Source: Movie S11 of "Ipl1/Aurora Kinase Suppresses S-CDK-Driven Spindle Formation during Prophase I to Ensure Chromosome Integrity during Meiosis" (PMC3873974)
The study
The authors use budding yeast (SK1 strains) put into meiosis in potassium acetate medium at 30°C, and ask how Aurora kinase (Ipl1), cyclin-dependent kinase and polo kinase (Cdc5) affect spindles during meiotic prophase I and when the DNA damage response is active.

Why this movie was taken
The caption gives dmc1Δ cdc5-mn cells, which cannot complete meiotic break repair and are depleted of Cdc5 in meiosis. Ipl1 is not depleted, so they are the comparison for the same strain with Ipl1 depleted. Filming began about 12 h into meiosis, in a microfluidic chamber. The text cites this movie number for both strains, so the genotype is not fully certain. Top left: H2B-mCherry (chromatin). Top right: Tub1-GFP (tubulin). Bottom left: empty. Bottom right: merge, chromatin magenta, tubulin green. Live images are maximum projections. There are 17 frames; the printed clock runs from 0 to 4 h, so about 15 min apart. Scale bar 5 µm.

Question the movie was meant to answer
What do the tubulin signal and the nuclei do over these hours in these cells?

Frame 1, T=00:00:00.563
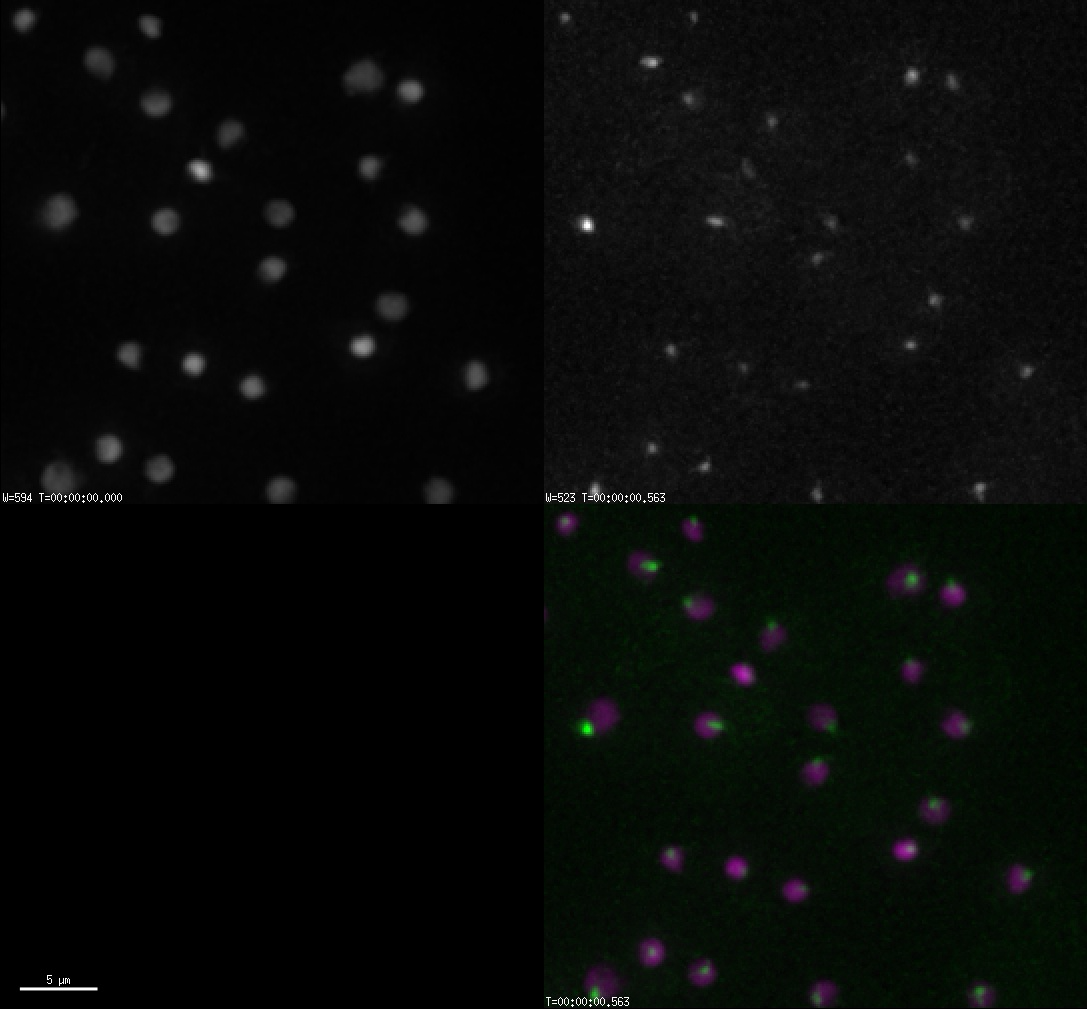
These diploid yeast cells are about 12 h into meiosis and appear held in a prophase I-like state: each has one rounded chromatin mass, marked by H2B-mCherry, and typically one small Tub1-GFP focus at its edge. Yeast keeps its nuclear envelope intact, and the spindle pole bodies embedded in it nucleate the microtubules. In prophase I the duplicated poles normally stay side by side, so a single focus fits a monopolar array, although this resolution cannot exclude a very short spindle. A few cells have a short bar about 1 µm long, which could be a small bipolar spindle or a microtubule bundle seen side-on. No nucleus is clearly stretched or divided.

Without Dmc1, resected meiotic breaks cannot be repaired by strand invasion; in other work, the resulting checkpoint signal blocks Ndt80 and hence the cyclins and Cdc5 needed to leave prophase. The cdc5-mn allele depletes Cdc5 further. The experiment asks whether poles stay together through this long arrest while Ipl1 is present, if the genotype is as captioned, or whether CDK activity can still drive spindle assembly. Nuclei differ in size and H2B brightness, perhaps reflecting compaction, expression or cell condition.

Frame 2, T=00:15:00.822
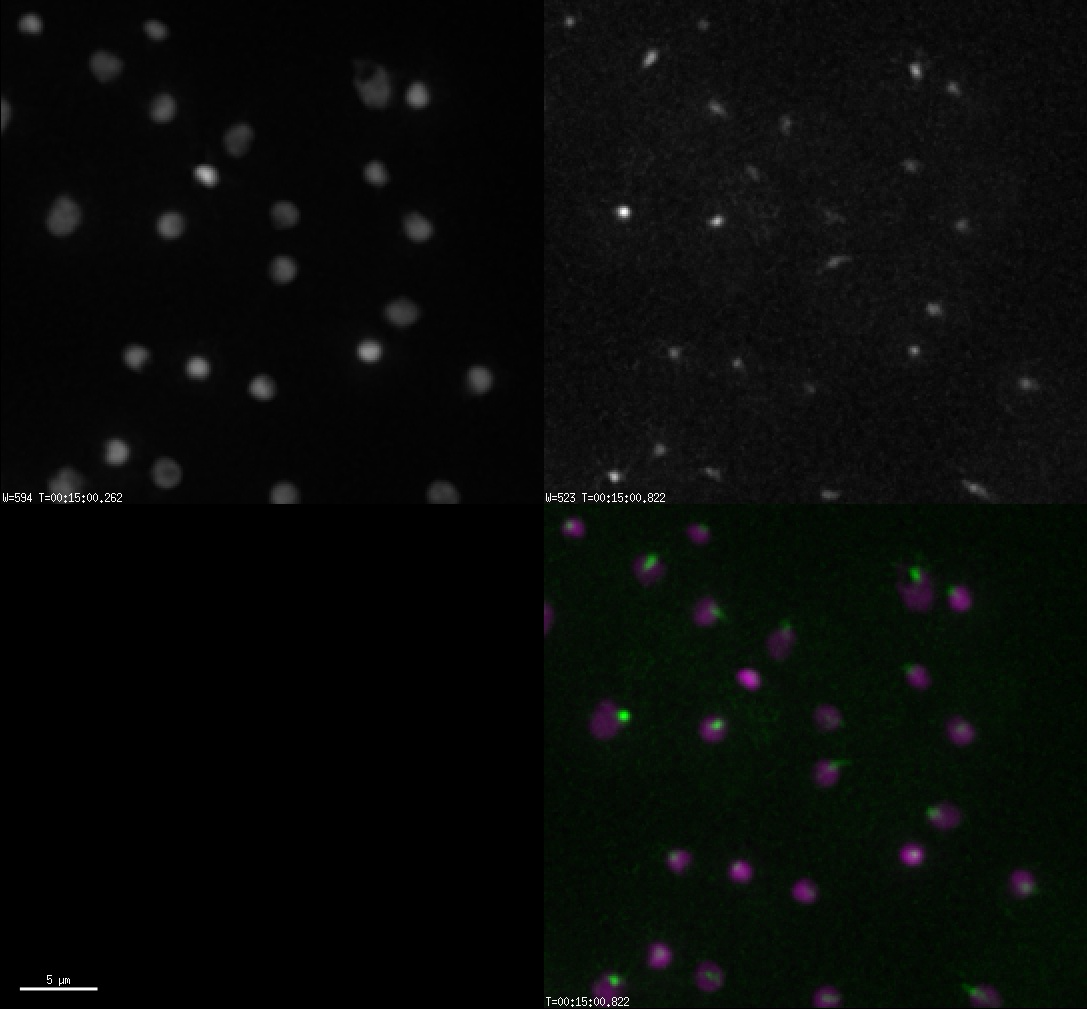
The cells remain arrested with undivided nuclei, but their microtubule arrays are moving and remodelling. In the cell with the brightest Tub1-GFP focus, the focus has shifted from one side of the large, dim nucleus to nearly the opposite side, staying at its edge. The pole probably travelled with a rotating nucleus or slid along the envelope; 15-minute sampling cannot separate these. Two other cells, one mid-field and one at the lower edge, now show streaks about 1.5–2 µm long that extend beyond the chromatin. These fit cytoplasmic microtubules growing from the outer face of the pole better than a spindle, which would lie inside the nucleus.

One of the earlier short bars has changed orientation and another now looks like a dot, so bar length alone is weak evidence for bipolarity. No focus has clearly split into two separated poles. One large nucleus has become patchy, with a gap in its H2B signal, perhaps through nuclear deformation or declining cell health.

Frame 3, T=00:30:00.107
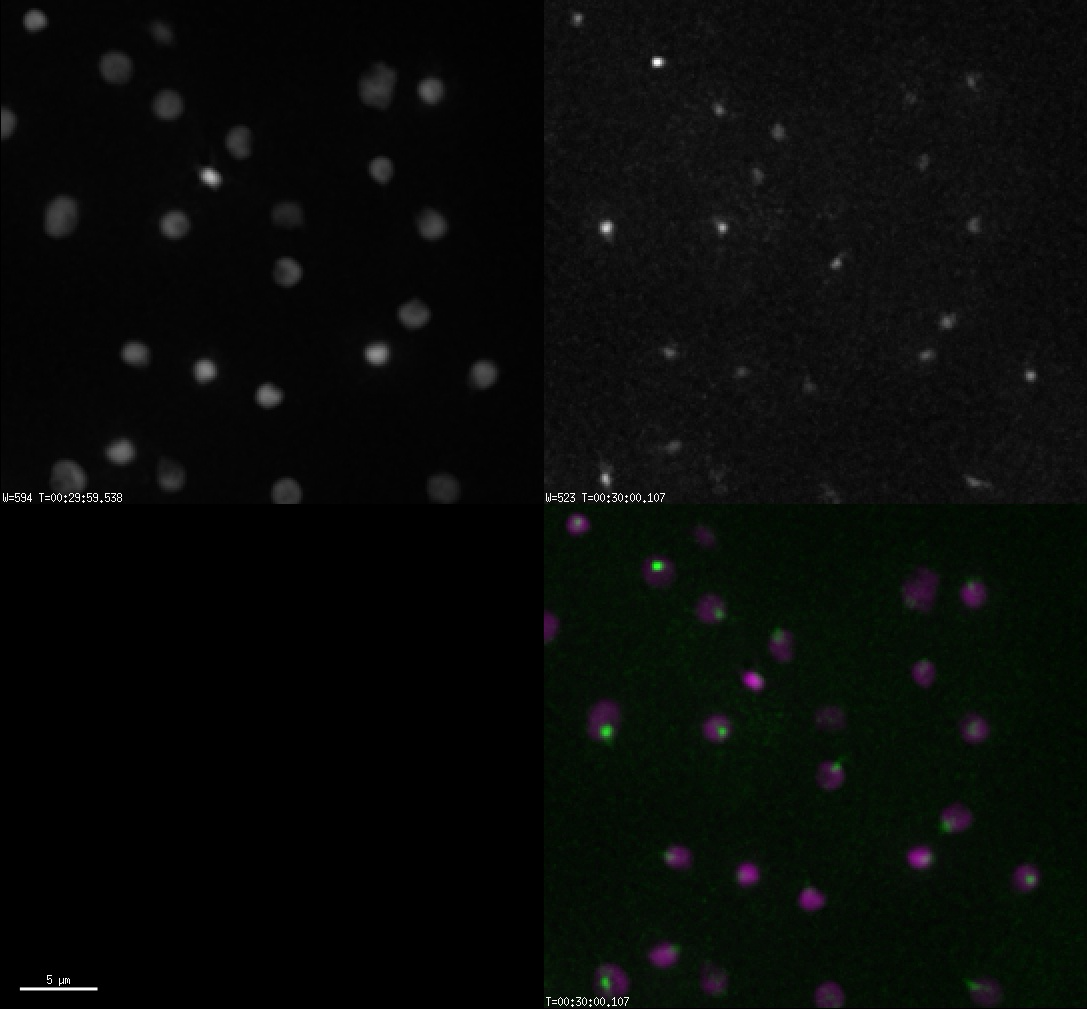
The cells stay in the arrest, each with an undivided nucleus, while the arrays keep turning and changing length with no lasting pole separation. In the upper-left cell, the short Tub1-GFP bar has become a compact, much brighter dot over the chromatin. Either a bundle or short spindle is now seen end-on, stacking its signal, or its microtubules have shortened around the pole. A cell near the right edge changes similarly. The mid-field streak has also shortened, probably as cytoplasmic microtubules depolymerised or tilted, whereas the lower-edge streak persists beyond its nucleus.

The brightest focus has moved again, about a quarter-turn around its large nucleus, so its pole remains mobile.

The patchy nucleus has largely lost its gap, which favours reversible deformation over the declining health suggested earlier, although its Tub1-GFP focus is now much weaker. Two other nuclei have dimmed and lost clear foci, perhaps because they drifted out of the imaged depth.

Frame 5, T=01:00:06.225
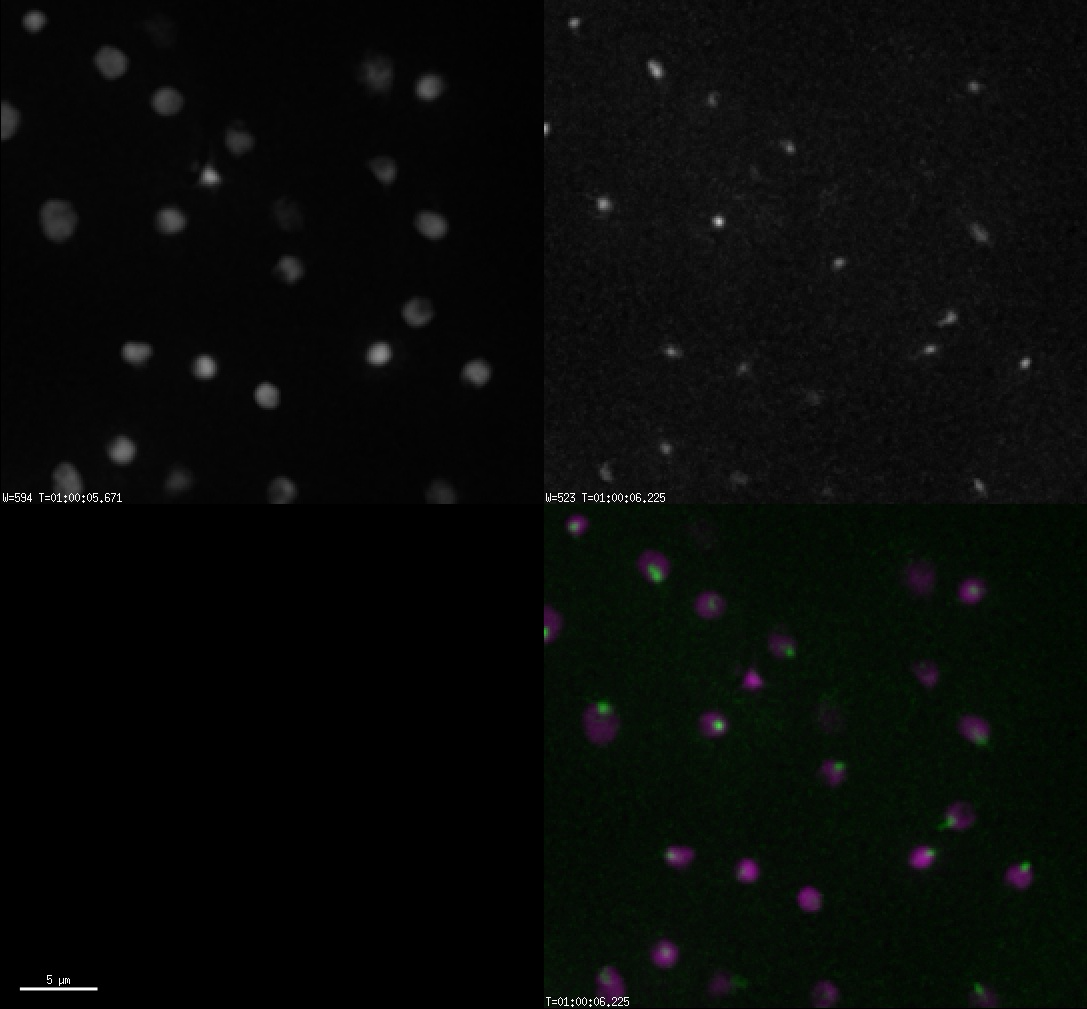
The arrest holds: poles keep moving and microtubules keep remodelling, but no nucleus divides and no focus resolves into two clearly separated poles. In the upper-left cell the compact Tub1-GFP dot opens into a bar, first projecting past the chromatin edge, then lying across the nucleus as a thick rod just over 1 µm long. This favours a rod previously seen end-on, though regrowth from a compact array is also possible. It is the best candidate so far for a short bipolar spindle, but a side-by-side pole pair with a microtubule bundle would look similar.

In the large left nucleus, the pole has travelled back to nearly the opposite side, probably as cytoplasmic microtubules push or pull on the envelope. Two cells toward the right now carry longer streaks; one extends beyond its chromatin, as expected of cytoplasmic microtubules. The lower-edge streak has shortened and turned.

Two round nuclei, one mid-field and one toward the right, now have a distinct H2B-poor notch on the side away from the pole. The nucleolus excludes most chromatin and lies opposite the spindle pole body in interphase yeast (PMC5201014), so the notch is probably the nucleolus. The patchy nucleus elongates, then dims and loses its focus. Several other nuclei dim with it, and the small, bright one becomes fainter and pointed, so a shift in imaged depth explains this better than declining health.

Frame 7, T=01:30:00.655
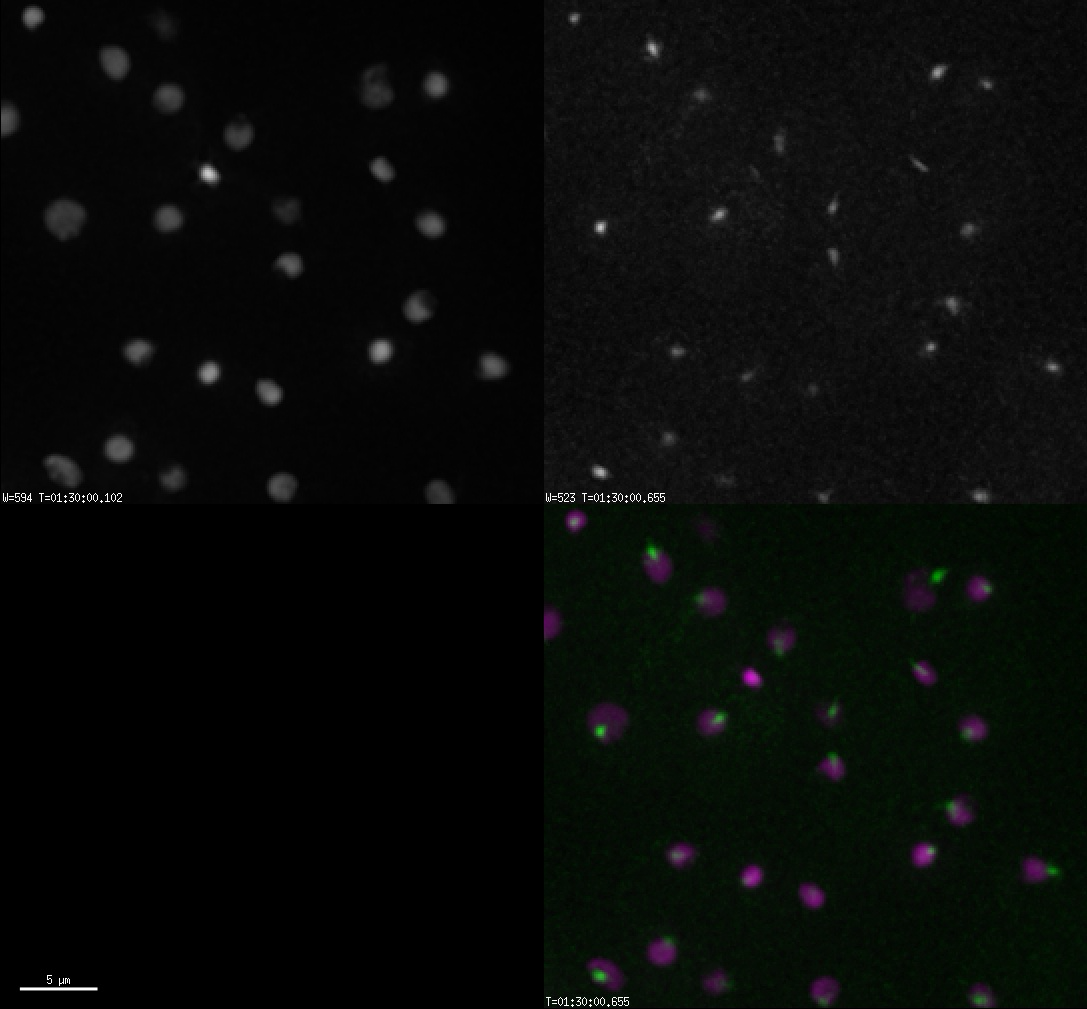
The arrest continues with every nucleus undivided, while forces acting on the poles shift whole nuclei. Near the right edge, one nucleus moves about 1 µm in the last 15 minutes with its Tub1-GFP focus now on the leading side, as if cytoplasmic microtubules were pulling it. In the large left nucleus, the chromatin is briefly distorted with the pole still at one end, then rounds up as the pole appears on nearly the opposite side. Actin-driven, telomere-led movement, known from other work on yeast meiotic prophase, could also contribute to such deformation and rotation.

The upper-left rod swings round and now projects beyond the chromatin, weakening its case as a short spindle. Three other cells show bars or thin streaks of about 1–1.5 µm, too small to prove pole separation.

The patchy nucleus regains a bright focus, first in its H2B-poor gap and then at its margin, as the mid-field nucleus that had faded also partly recovers. The notches in the two round nuclei are still present and still lie away from the pole, as expected of nucleoli.

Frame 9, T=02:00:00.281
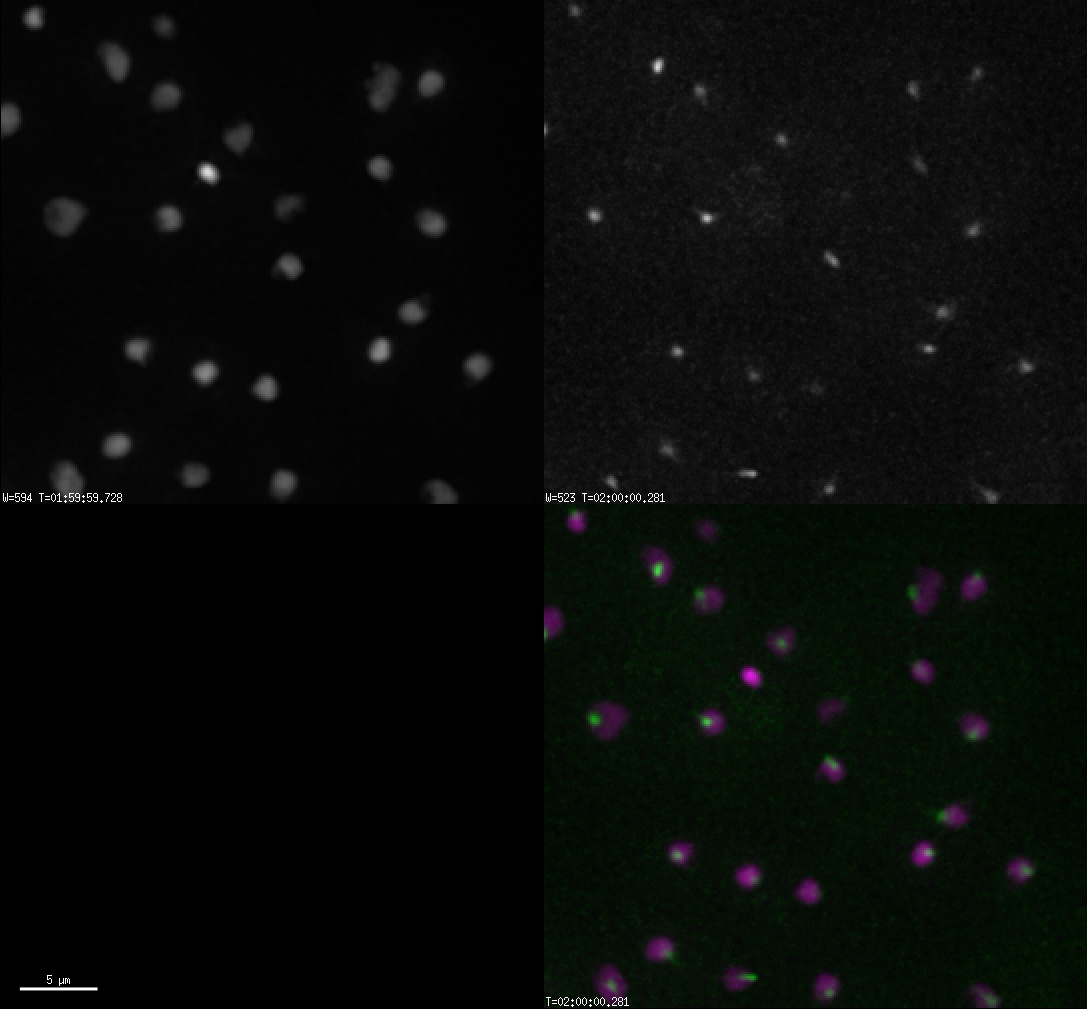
The arrest persists, with chromatin undivided and no resolved pole pair, while individual nuclei are still shifted and deformed. Near the right edge, the nucleus that had advanced with its pole in front moves back about 1 µm, with the Tub1-GFP focus at first on its trailing side. Reversible movement fits cytoplasmic microtubules alternately pushing and pulling on the pole, or actin forces acting elsewhere on the envelope. At the lower edge, another nucleus shifts by over 1 µm toward the side where a streak of about 1 µm now extends past the chromatin, consistent with pulling.

The upper-left array lies over the chromatin as a bright bar of about 0.8 µm, so it has not matured into an elongating spindle. The patchy nucleus becomes longer, but its single visible focus lies along one side; spindle elongation would instead place poles near both ends.

Several nuclei dim together, then recover, favouring a focus change over loss of chromatin. In the same dim frame the small, bright nucleus looks like a faint triangle and one toward the upper right like a wedge; both are compact again 15 minutes later. Because their shape changes with the shared dimming, it cannot be read as pulling on the envelope.

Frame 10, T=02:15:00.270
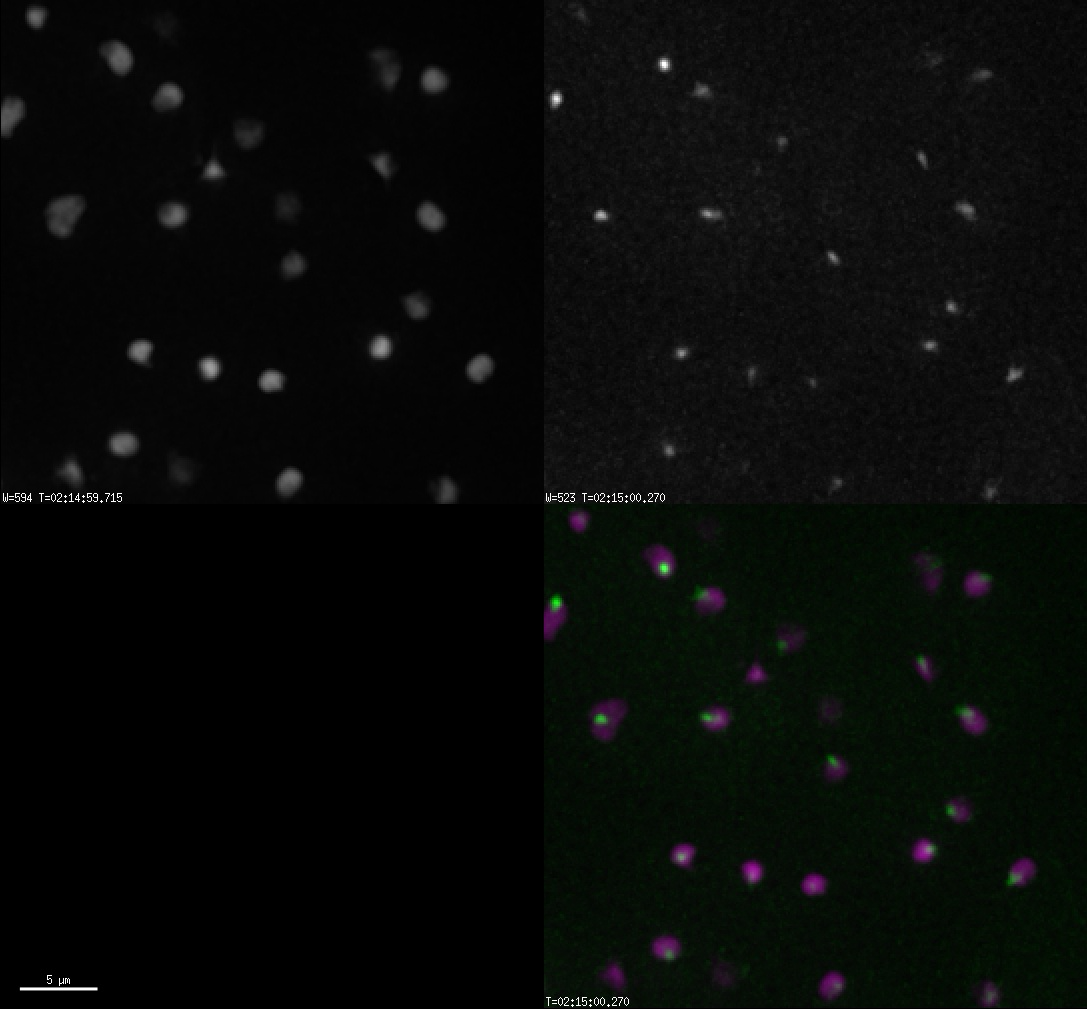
The arrest holds, with no nucleus dividing, while the poles keep circulating in some cells. In the large left nucleus the chromatin becomes elongated and indented, with its pole now over it; this nucleus stays bright, so the change is probably a real deformation. In two nuclei near the right edge, the Tub1-GFP focus moves a third of a turn or more around the chromatin.

The small, bright nucleus again looks like a dimmer triangle with thin tips, and the upper-right nucleus like a wedge with a streak along one side. The triangle repeats the shape and orientation it had when other nuclei dimmed together half an hour earlier, and several dim now. A fixed nucleus imaged at another depth explains this better than a new pull by telomeres and actin. It has no clear Tub1-GFP focus, so it may belong to a dead or inactive cell.

Near the large nucleus, another array lengthens to about 1 µm, lying mostly over the chromatin and barely passing its edge, so a short spindle and a microtubule bundle are both possible. At the lower edge, the nucleus that had shifted moves back about 1 µm and fades with its streak, so depolymerisation cannot be inferred.

